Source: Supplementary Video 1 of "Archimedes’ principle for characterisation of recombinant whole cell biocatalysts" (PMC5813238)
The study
The authors grow single Escherichia coli cells into microcolonies inside calcium-alginate hydrogel beads ("nanolitre reactors", nLRs, 200 to 500 µm in diameter). They test whether catalase, an enzyme that splits hydrogen peroxide into water and oxygen, can serve as a marker for analysing and sorting many colonies in parallel.

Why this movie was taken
It belongs to the initial characterisation of the marker. It shows nLRs exposed to dilute hydrogen peroxide. The cells are probably E. coli MDS42 carrying plasmid pCat (Listeria seeligeri catalase, anhydrotetracycline-inducible), but the caption does not name the strain. In the small-scale protocol, peroxide was added to about 1.75% final; the exact dose here is not stated. The image is greyscale, apparently bright field, with no fluorescent marker. The file opens with a title card and ends with an ETH Zürich logo over a fading image; neither is data. A clock in seconds is printed at top right (08 sec on the last frame) and a 100 µm scale bar at bottom right. Playback speed is not stated.

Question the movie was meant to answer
What, if anything, changes inside an nLR during exposure to hydrogen peroxide, where, and how fast?

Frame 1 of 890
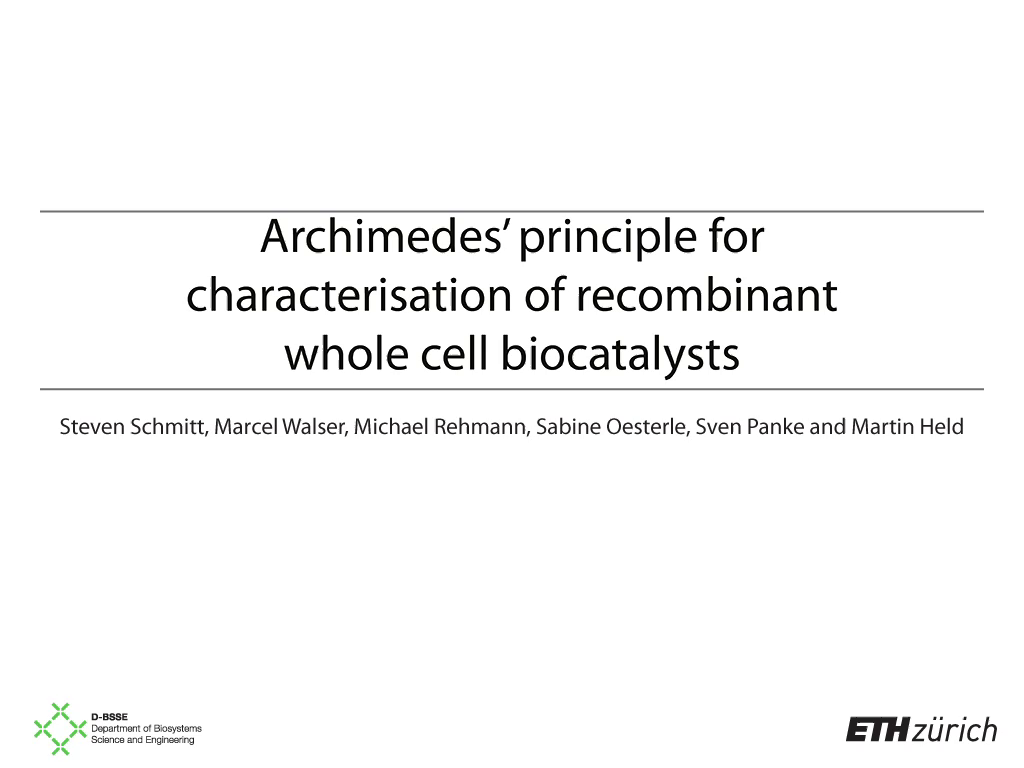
The system is a set of clonal E. coli microcolonies, each grown from a single cell trapped in a calcium-alginate bead. The alginate mesh holds the cells in place, while water and small solutes such as hydrogen peroxide diffuse through it. The cells probably carry pCat, in which anhydrotetracycline relieves repression of a Listeria seeligeri catalase gene. E. coli also has catalases of its own, so some background activity is expected. Catalase is a very fast haem enzyme that turns two peroxide molecules into two waters and one oxygen, normally protecting the cell from oxidative damage.

Here that defence becomes a readout. Peroxide crosses membranes readily, so intact colonies should be able to consume it. If they make oxygen faster than it can diffuse out of the bead, the gel liquid will supersaturate and gas may nucleate as bubbles, most plausibly in or near a colony. Enough trapped gas would make the bead buoyant, hence the "Archimedes" of the title. The experiment asks whether this happens, where, and how quickly.

The state of the cells cannot be judged yet: this frame is a title card showing no beads or colonies, so it gives no evidence about induction, peroxide arrival or gas.

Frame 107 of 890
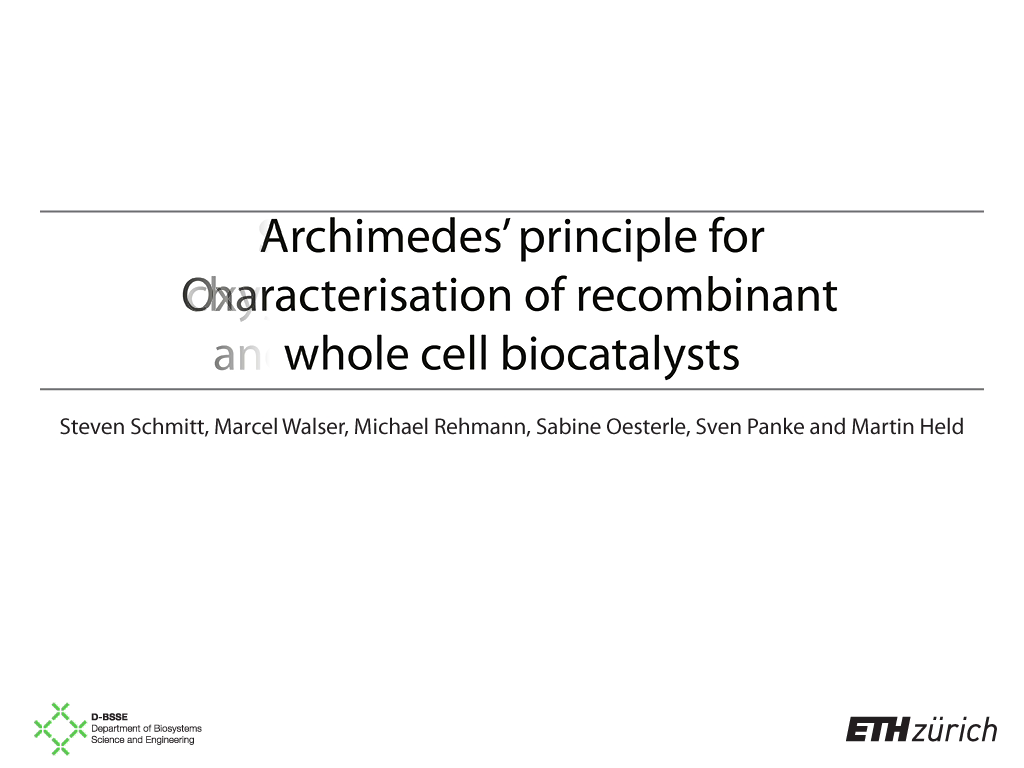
The microcolonies have still not come into view, so nothing can yet be said about what the cells or their catalase are doing. The title card is only giving way to a second caption, whose first legible letters, "Oxy", probably begin "Oxygen". If so, the authors are naming oxygen as the product to watch, which fits the earlier expectation of catalase-driven gas release but is not evidence for it.

These frames also carry no experimental time: no clock is shown, so they should not be counted as a lag before the cells respond to peroxide. When the beads appear, the first thing to check is whether they are still free of gas, because peroxide may already have reached the colonies before recording began.

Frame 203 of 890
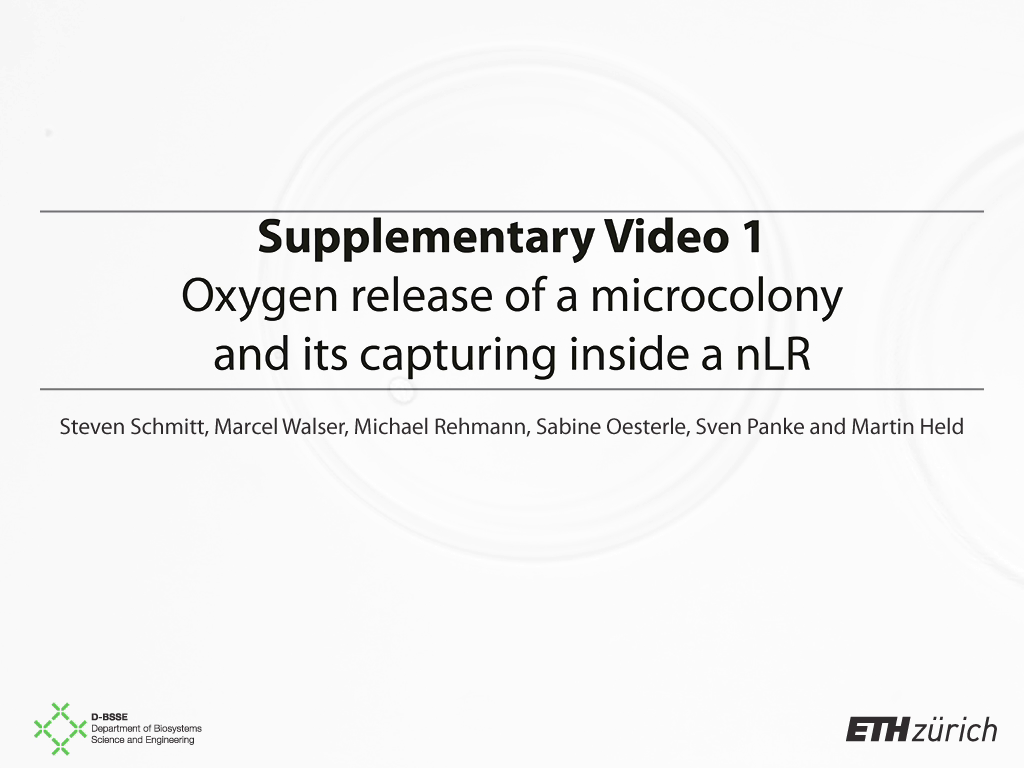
An nLR now fades in behind the caption: a round alginate bead holding one small, round body, with part of a second bead alongside. The body is probably the microcolony. A founder cell trapped at random and dividing against the surrounding gel would give a compact, roughly spherical clone, and this one lies well off the bead's centre. At this contrast, though, a young gas bubble could look similar.

If it is the colony, its position matters: peroxide has a shorter path from the nearer bead surface, and over such distances small solutes typically diffuse in seconds to tens of seconds. Oxygen would also escape more easily on that side.

No large gas pocket is evident in the bead, but the faded image cannot exclude small bubbles. The caption confirms the "Oxygen" reading and narrows the focus to one microcolony's oxygen and its capture inside an nLR; that is the authors' claim, not yet something seen. No clock has appeared, so timing has not begun.

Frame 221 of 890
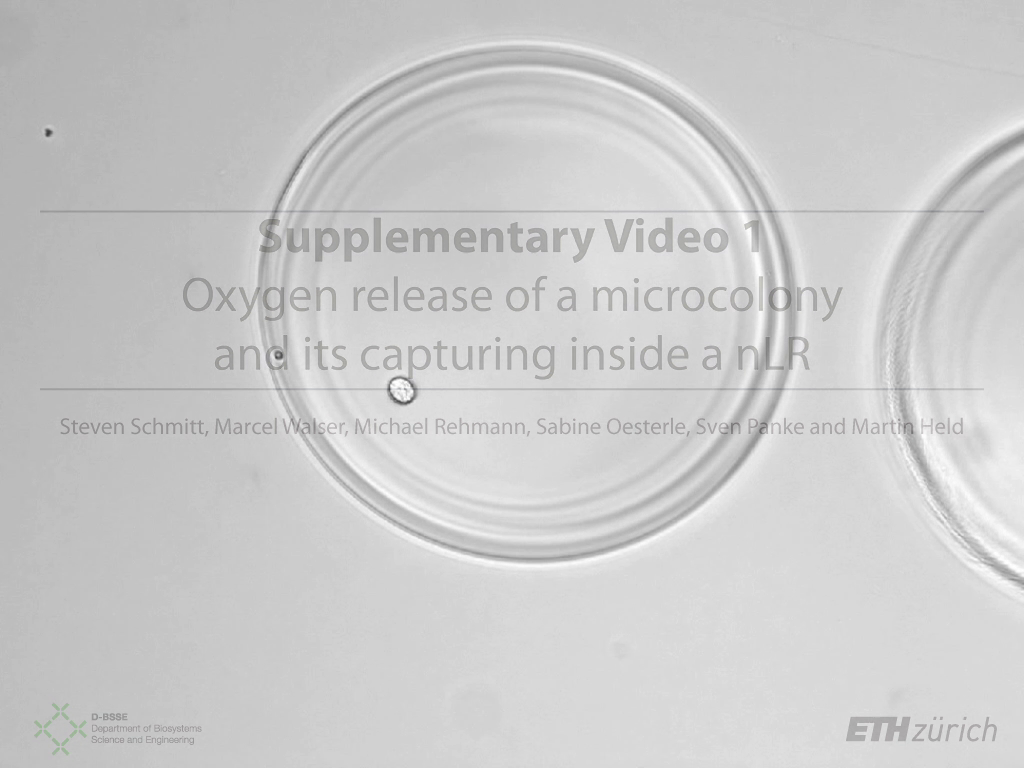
The bead's small body can now be read as a microcolony rather than a gas bubble. Its interior is grainy and its outline slightly oval, as expected of many packed rods scattering light, whereas a bubble would be smooth inside with a broad dark rim. This settles the ambiguity in my last note.

The colony is about one-eighteenth of the bead's diameter. For a 200 to 500 µm bead that is roughly 11 to 28 µm across, so probably hundreds to several thousand cells in well under a thousandth of the bead's volume. Any oxygen would therefore come from a near-point source, with the steepest supersaturation in or beside the colony.

The surrounding gel shows no clear bubble, and the colony keeps its size and place while the caption fades. Dissolved oxygen would be invisible here, so catalase may already be working. A tiny dark spot at the bead's rim is unidentified.

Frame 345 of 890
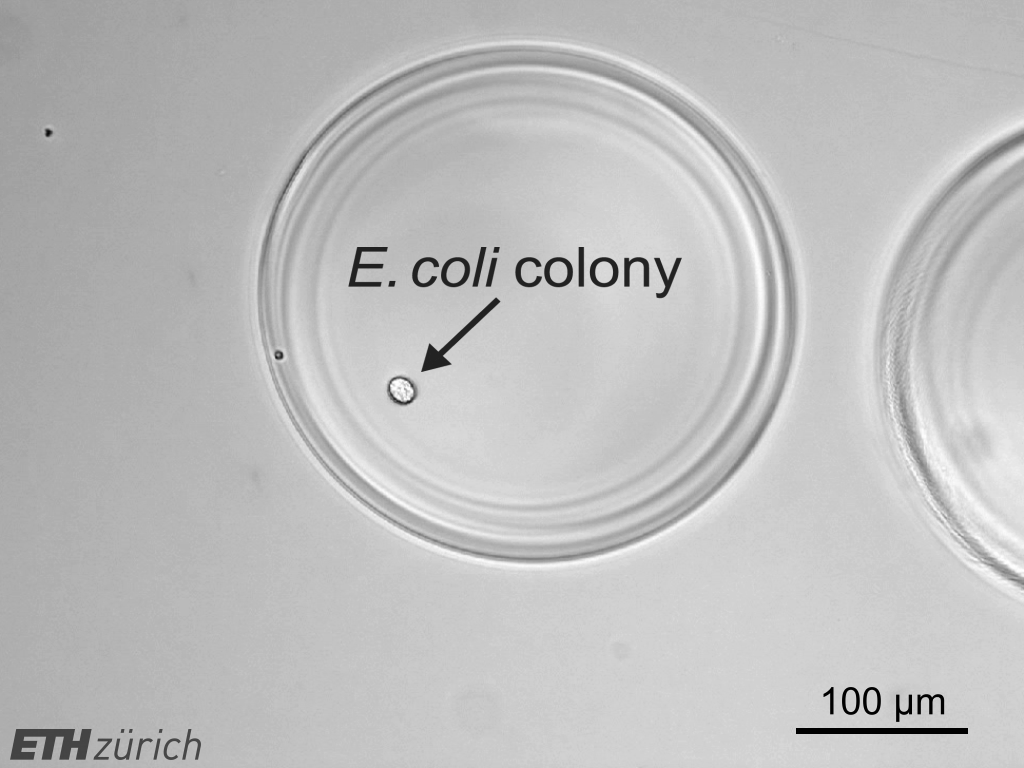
The colony shows no sign of oxygen coming out as gas: its grainy texture, size and place are steady, and the surrounding gel stays clear. The authors' label confirms that it is the *E. coli* colony. With no clock shown, this may be a held image used for labelling, so the stillness cannot count as a lag in catalase action, and dissolved oxygen would be invisible anyway.

The scale bar now makes the geometry firmer. The bead is about 310 µm across, or some 15 nL, and the colony about 16 µm, suggesting roughly a thousand cells, perhaps ten generations from one founder. The colony lies at most about 65 µm from the nearest bead surface, and less if it is off the focal midplane. Peroxide should cover that in a few seconds, so once it reaches the bead, transport alone should not delay the reaction much.

The rim spot is also unchanged, which argues against an actively growing bubble if time is running.

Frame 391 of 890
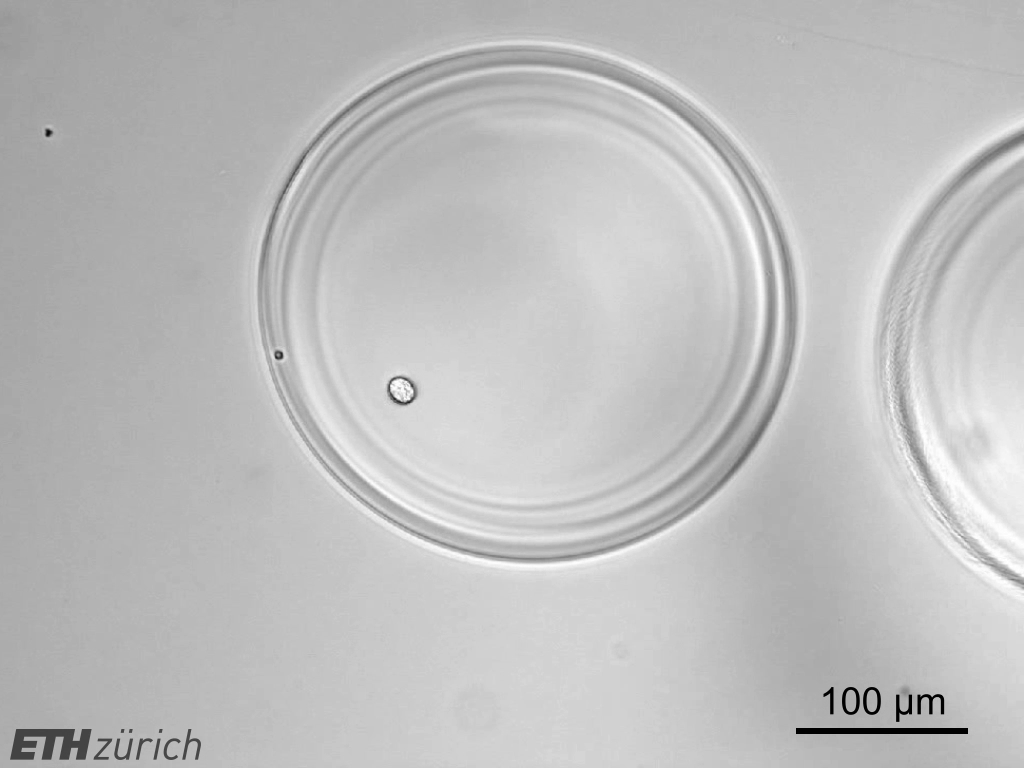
The colony still gives no visible gas: its grainy body keeps its size and place, and the gel around it stays clear. What changes is outside it. After the label fades, a soft, broad shadow spreads through the liquid between the two beads and persists, so time is now running and the earlier stillness was probably a held image.

The shadow is too diffuse and too far from the colony to be its oxygen. It is probably an out-of-focus pipette tip, or peroxide of different refractive index mixing in, which would make this the start of exposure. A bubble or bead drifting above the focal plane could look similar. The beads do not shift, so any flow is gentle or the alginate spheres are resting firmly.

If peroxide is arriving, it must still cross the gel before catalase can act. The rim spot remains unchanged, further weakening the idea that it is a growing bubble. No clock is shown yet.

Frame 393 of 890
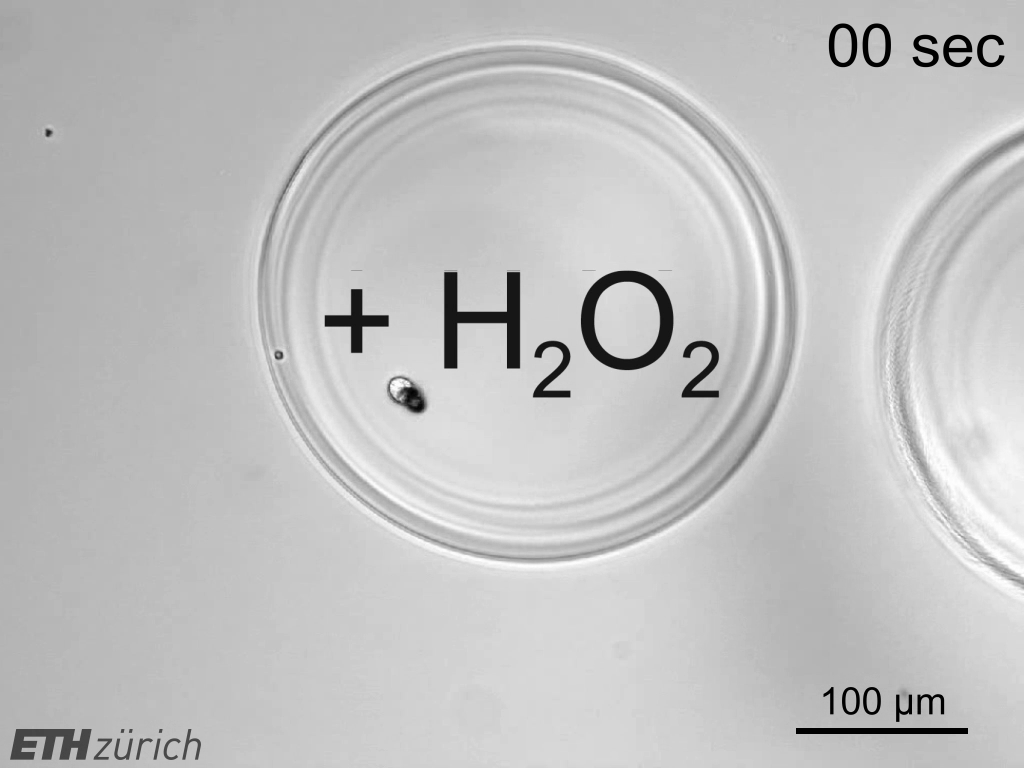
The colony is now releasing oxygen as gas: a dark, lumpy pocket about 17 by 12 µm, probably one or a few bubbles, appears against one flank within a frame or two. Gas bends light far more strongly than packed cells or gel, so it looks dark, while the exposed part of the colony keeps its grainy texture and place. Bubbles at the colony and none visible elsewhere in the gel fit catalase creating the steepest supersaturation there; the cell-gel boundary probably helps nucleation.

A pocket this size holds only about 1 pL. At the protocol's roughly 0.5 M peroxide, a fraction of a picolitre of solution would supply it, so a sudden start is plausible.

The caption marks peroxide addition and the clock reads 00 sec, yet peroxide needs time to cross the gel, so it probably arrived earlier, perhaps with the shadow. That shadow carries on almost unbroken and the beads have not moved, so a long cut in the footage is unlikely, although the true moment of addition is still unknown. A no-catalase control is still needed.

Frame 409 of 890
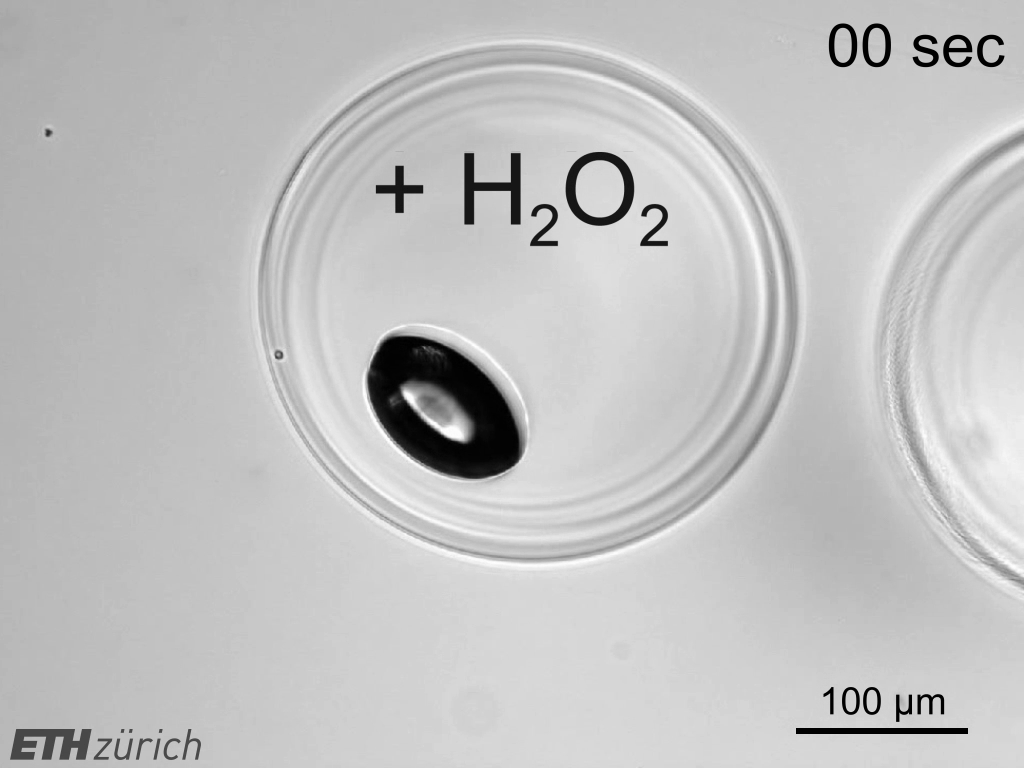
The colony's oxygen is now inflating a single gas cavity that opens the alginate from the flank where gas first appeared. It lengthens mostly along a line roughly parallel to the nearer bead surface, widens more toward the bead's centre than toward that surface, and then spreads back over the colony. It reaches about 105 by 65 µm before the clock leaves 00 sec. Its diameter grows fastest at first and then slows, but its volume rises almost linearly from the moment gas appears, so the supply starts at full rate and has not visibly fallen.

The cavity holds perhaps 0.2 to 0.4 nL. At the protocol's dose that needs under 1% of the bead's peroxide, so substrate is far from exhausted. The rate is probably fed by fast catalase plus dissolved oxygen coming out of supersaturated liquid.

Surface tension would round a free bubble, so this flattened shape suggests the gas is splitting or stretching the gel, which also traps it. The bead's outline and position hold, so the deformation is local and there is no sign of lift yet. The gas soon covers the colony; a faint grainy patch near its old place may be the cells seen through it, but their integrity cannot be judged.

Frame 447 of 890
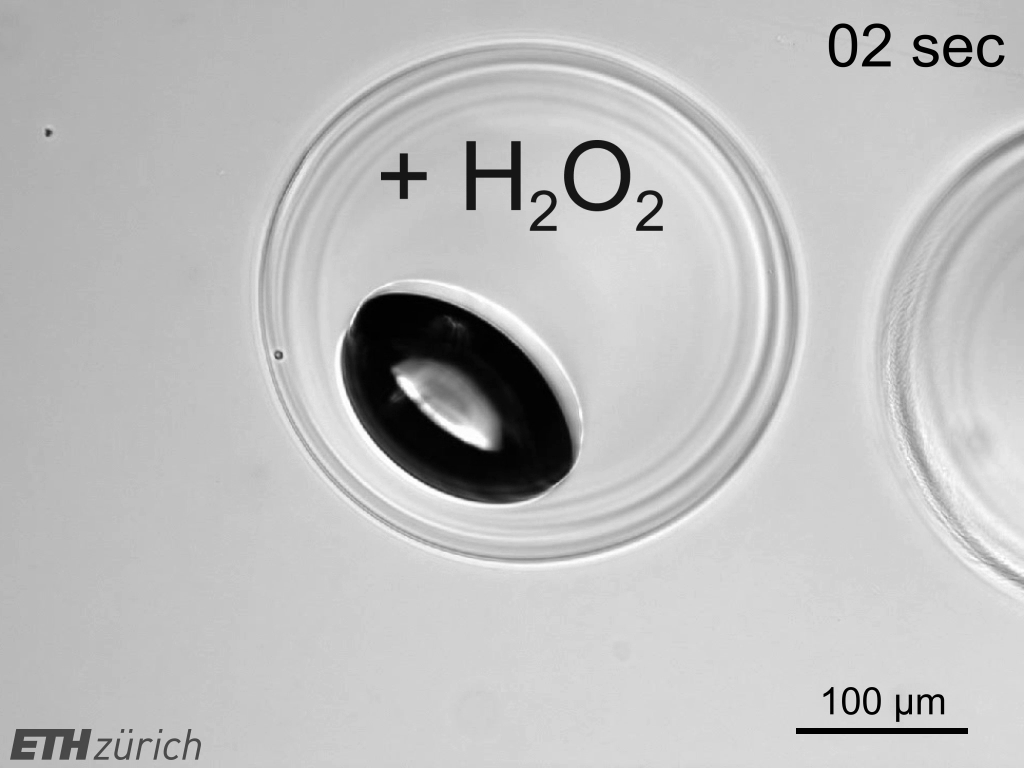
The colony keeps feeding oxygen into the same cavity, which grows from about 105 by 65 to 155 by 100 µm by 02 sec. Its volume roughly triples to about 1 nL, at a fairly steady 0.4 to 0.6 nL per second. At the protocol's dose, diffusion to a 16 µm colony could deliver enough peroxide for this, so supply may limit the rate as much as catalase does. The cells' share and the share from earlier supersaturation cannot be separated.

The cavity nearly keeps its proportions, with a sharp notch at one end and a widening clear crescent along its inward face. This supports a lens-shaped split in the alginate, with liquid probably lying between gas and gel. It also advances toward the nearer bead surface, but stays enclosed.

Gas fills 5 to 8% of the bead, yet its outline widens by only 1 to 2 µm on the two sides facing the split; the gel probably loses water or bulges along the viewing axis. There is no visible lift. Outside, the broad shadow drifts across the neighbouring bead and fades, as a withdrawn pipette tip or dispersing liquid would. The visible part of that bead stays gas-free; a blurred patch 15 to 20 µm wide inside its outline could be an out-of-focus colony or debris.

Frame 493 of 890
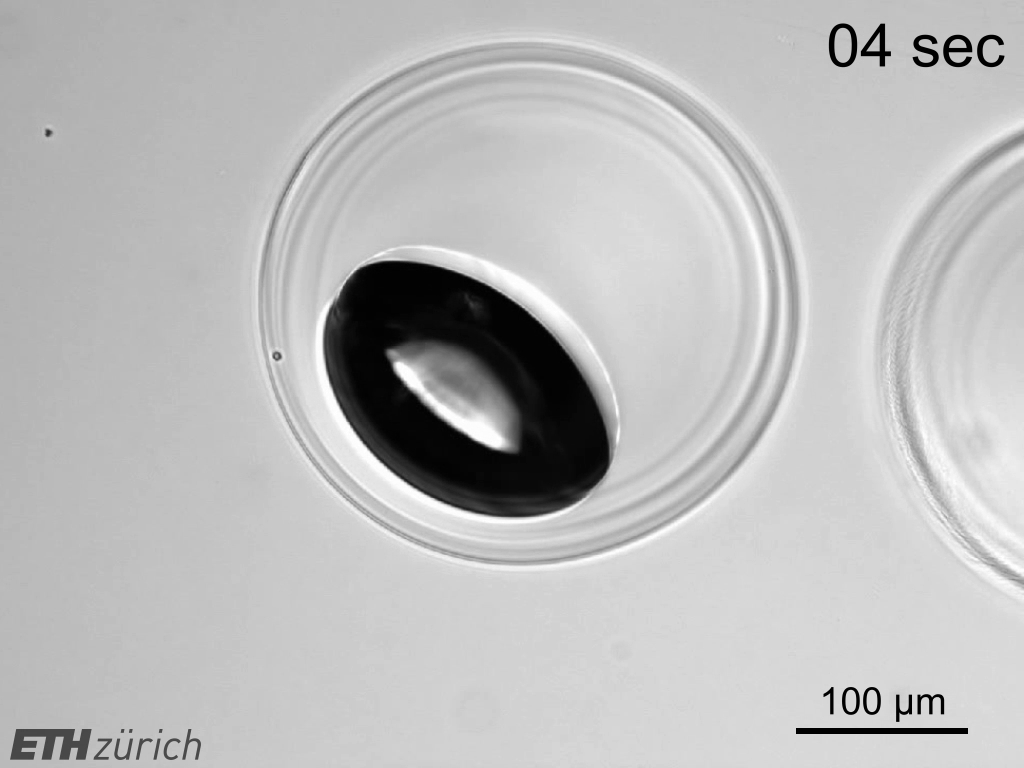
The colony's catalase is probably still working, because oxygen continues to fill the cavity with no visible slowdown by 04 sec. The gas reaches about 187 by 122 µm, roughly 1.4 to 2.3 nL depending on its unseen depth. Volume nearly doubles in about 2 s and rises by similar amounts in each half of that interval. A one-off release from supersaturated liquid should be fading by now, so ongoing catalysis probably dominates. Catalase can be inactivated by its own substrate (PMC8773236), but any such loss has not yet cut total output.

The cavity enlarges with little change of shape, its inward face advancing nearly four times as far as the outward one. The gel wall on the nearer side thins to about 25 to 35 µm but holds, now bulging outward by about 4 µm in all. The opposite side of the bead moves out by about 2 µm while the rim beyond the cavity's ends draws in by about 1 µm, as if the gas were prising two faces of gel apart.

Gas now equals perhaps 9 to 15% of the bead's volume, probably enough for flotation if it has displaced liquid. The bead nevertheless stays put, so it may be adhering to or confined by a surface.

